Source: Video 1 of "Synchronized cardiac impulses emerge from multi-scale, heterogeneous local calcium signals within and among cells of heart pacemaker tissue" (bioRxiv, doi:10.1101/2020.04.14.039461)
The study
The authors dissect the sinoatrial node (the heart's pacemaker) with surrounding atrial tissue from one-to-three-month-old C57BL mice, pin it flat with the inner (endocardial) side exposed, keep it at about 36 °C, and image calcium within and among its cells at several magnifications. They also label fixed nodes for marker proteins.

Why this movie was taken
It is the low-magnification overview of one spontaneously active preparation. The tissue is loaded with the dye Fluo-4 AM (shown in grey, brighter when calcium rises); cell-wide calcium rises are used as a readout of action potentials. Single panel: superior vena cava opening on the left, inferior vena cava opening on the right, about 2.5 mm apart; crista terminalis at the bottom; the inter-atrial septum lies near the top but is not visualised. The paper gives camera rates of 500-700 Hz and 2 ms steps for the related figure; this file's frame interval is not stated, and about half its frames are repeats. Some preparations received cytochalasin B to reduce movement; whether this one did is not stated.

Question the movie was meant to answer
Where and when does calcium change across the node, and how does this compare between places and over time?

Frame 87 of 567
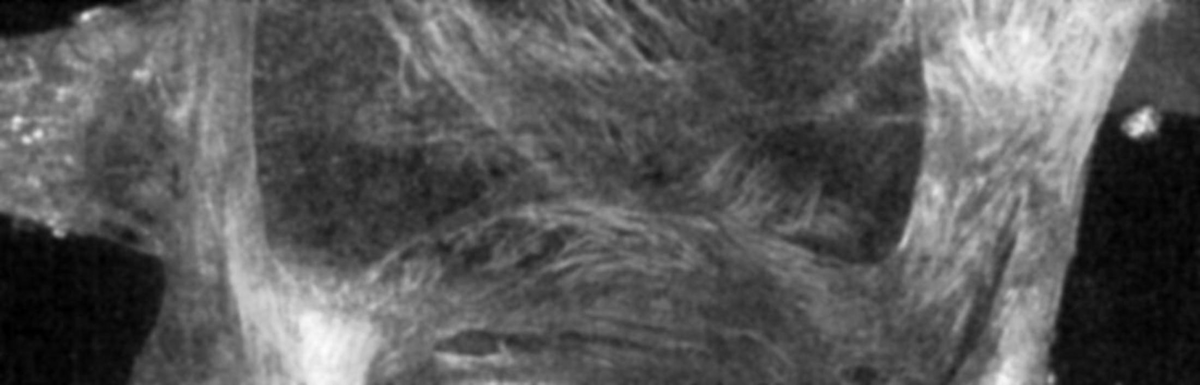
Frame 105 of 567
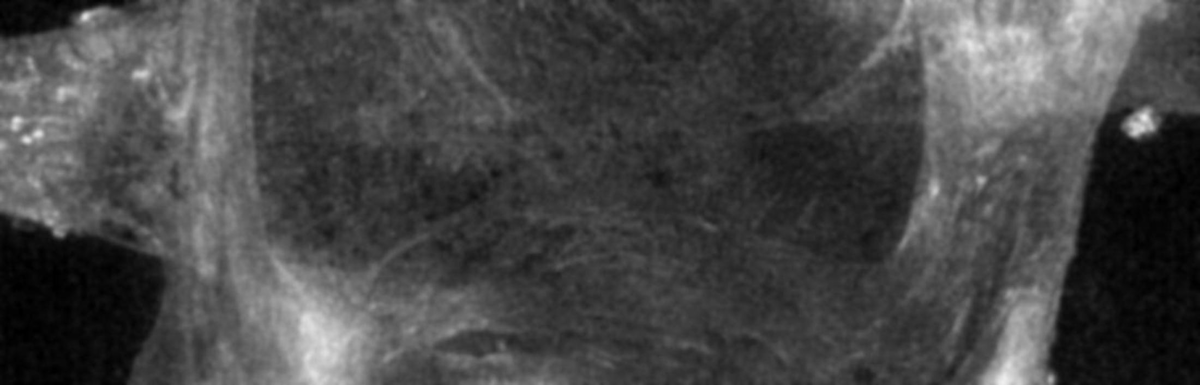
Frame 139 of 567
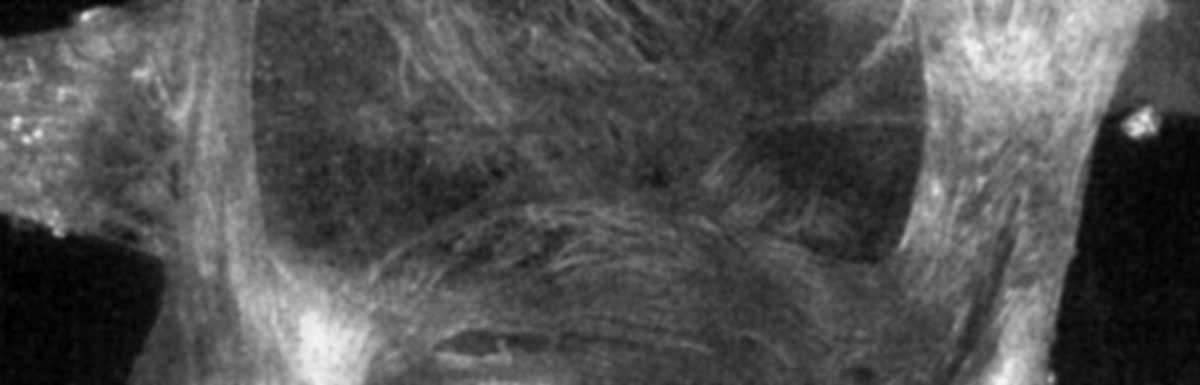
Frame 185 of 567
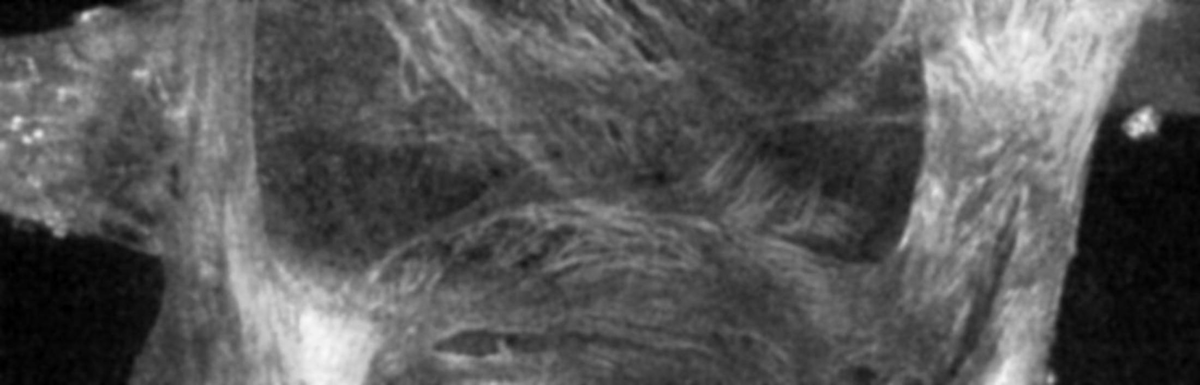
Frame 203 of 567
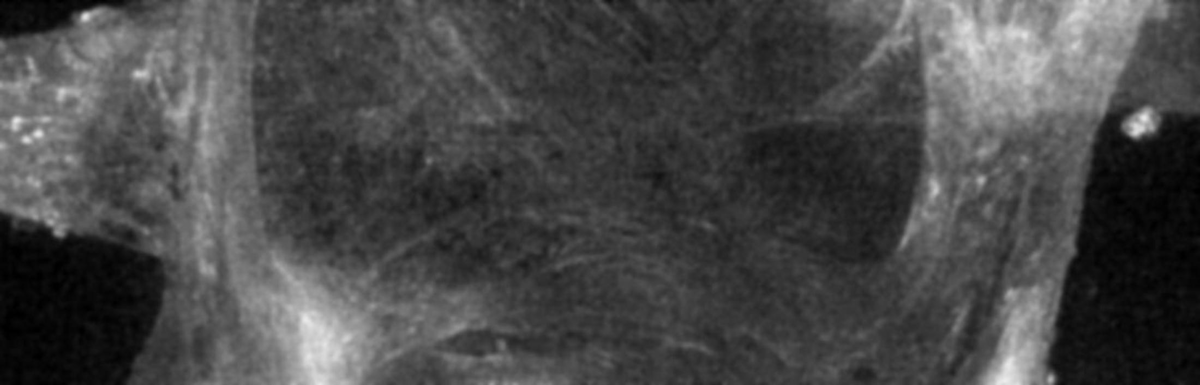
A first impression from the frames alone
The direction of activation along the septal bundle appears to reverse during the recording. Seen: on early beats the superior end leads, near beat 8 the bundle rises almost simultaneously along its length, and on beats 10 and 11 the crista end is slightly ahead. Inference: two wavefronts reach the same bundle, and their collision point moves along it as the superior input becomes later. The roughly one-frame pause at the contact with the active strands suggests weak coupling or a load mismatch there. A reversal is harder to explain than a mere delay if there is only one slowing route.

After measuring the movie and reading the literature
Septal excitation slips later; reversal is not established
In one beating mouse pacemaker preparation, the septal muscle bundle is excited progressively later, by about 7 ms over eleven beats, so it changes from firing before the crista-side strands to firing after them, but its apparent reversal of direction disappears when blurred light from neighbouring tissue is subtracted.

The test that matters most came out against a reversal. When activation is followed along the traced ridge of the septal bundle, none of 11 beats starts at the crista end beyond 2 SD. When light from both flanks is subtracted, the superior part leads on all 11 beats (10 beyond 2 SD), and the end-to-end gradient does not change between early and late beats (+0.16 frames, SD 0.21). Subtracting the node-side flank alone even gives the opposite trend. Full subtraction may over-correct, since the flanks are also tissue, but half subtraction already removes nearly half of the trend.

The first reader's description is nevertheless visible in ordinary wide boxes: superior end first on 7 of 11 beats, equal on beat 8, crista end first on beats 9-11. The likely reason is blur. Crista-strand light arrives at a fixed early time and mixes most with the bundle's lower end, so it pulls that end forward once the bundle is late. This was named in advance as a refutation, and it largely applies. In-focus texture across the whole septal sheet gives only 1 of 11 reversed beats, and none away from the strands, although raw sheet light reverses on 3 or 4.

What is real is a slip of the bundle as a whole. Relative to the SVC corner its superior end moves from 0.5 to 4.0 frames over 11 beats, about 7 ms at an assumed 2 ms per frame, while strands and inferior vena cava barely move. After subtraction the top, middle and lower parts shift by 3.2, 2.7 and 3.3 frames. The superior end precedes the strands on beats 1-4 and follows them on beats 5-11. The change occupies only the septal/SVC-side quadrant, and the visible nodal lead spot has no trend.

Cause and mechanism are untested: a slowing exit route or a slightly slower septal pacemaker would fit, and the input starts outside the frame. A collision at the contact on early beats is plausible but a collision moving through the bundle is not established, nor is weak coupling.

Video 2, from the same preparation, shows the bundle leading stably for 14 of 14 beats. The paper plots an early-type sequence (Fig 3B) and a late-septum map (Fig 15A) without comment. The nearest paper opened reports beat-to-beat jumps of the nodal origin; a slip of septal timing with fixed origin remains as new, in one preparation for about one second.

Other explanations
(a) Moving collision with true reversal, 0.2. For: raw wide boxes, raw sheet gradient, and a late ridge at the contact that is clear on early beats and fades on late ones (bundle 0.84, contact 2.74, strands 1.53 frames on beat 1). Against: 0 of 11 beats reverse on the traced ridge, and the gradient change vanishes with flank subtraction. The ridge is itself uncorrected light.
(b) Causes of the slip: slowing exit route from the same node, about 0.5; second septal pacemaker with about 0.7% longer period, about 0.3; other or unseen shift, about 0.2. The septum follows the 46-frame cycle (46.4 against 46.1), which favours a common driver, but dropped frames could also make that cycle and cannot be excluded. None was tested by intervention.
(c) Shift of the visible leading site: spots at (440,190) and (475,175) show no trend relative to the corner after ring subtraction, though onsets scatter by about 3 frames.
(d) Weak coupling at the contact: strands-to-contact delay is about 1.2-1.5 frames on early and late beats, compatible with local slowing; not separable from collision or haze.
(e) Splice or codec artefact of the slip, 0.03: it is graded and spatially confined.

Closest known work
Nearest opened: PMC7770336 (passages), rat and human optical mapping beat by beat. Same: activation pattern changes between beats. Differs: there the leading site jumps between superior and inferior nodes with rate or drugs; here the visible lead spot and crista timing stay fixed while septal timing slips. That gradual slip, in one preparation over 11 beats, is all that is left as new.
PMC7641277 (opened, passages): mouse; leading region stable at baseline, shifts toward septum or IVC with carbachol; septal slip not found in the passages.
PMC6698704 (opened, passages): mouse calcium/voltage mapping; pacing moves the origin; no spontaneous slip found in the passages.
PMC6981137, PMC5584965 (search abstracts only): human node exit routes and beat-to-beat variability.
PMC9665107 (published version of the source): could not be read.

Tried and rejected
Reversal along the bundle: 3 of 11 beats in raw wide boxes, 0 of 11 on the traced ridge and after haze subtraction; withdrawn as a firm claim. My earlier in-focus sheet reversal used overlapping blocks; with non-overlapping blocks it exceeds 2 SD in 1 of 11 beats, and 0 of 11 away from the strands. High-pass low-minus-mid in narrow strips had no consistent trend and was often negative on early beats too; after flank subtraction its late-minus-early change is +0.62, SD 0.24, opposite to a reversal. Nodal drift at (475,175): haze, gone after ring subtraction. Flashing spot at (513,55) (near frames 52, 217, 415): does not drive the bundle. Wenckebach: increments do not shrink and no beat drops. Motion, bleaching, repeats: not found. Crista plane fits, a control, have noisy direction.

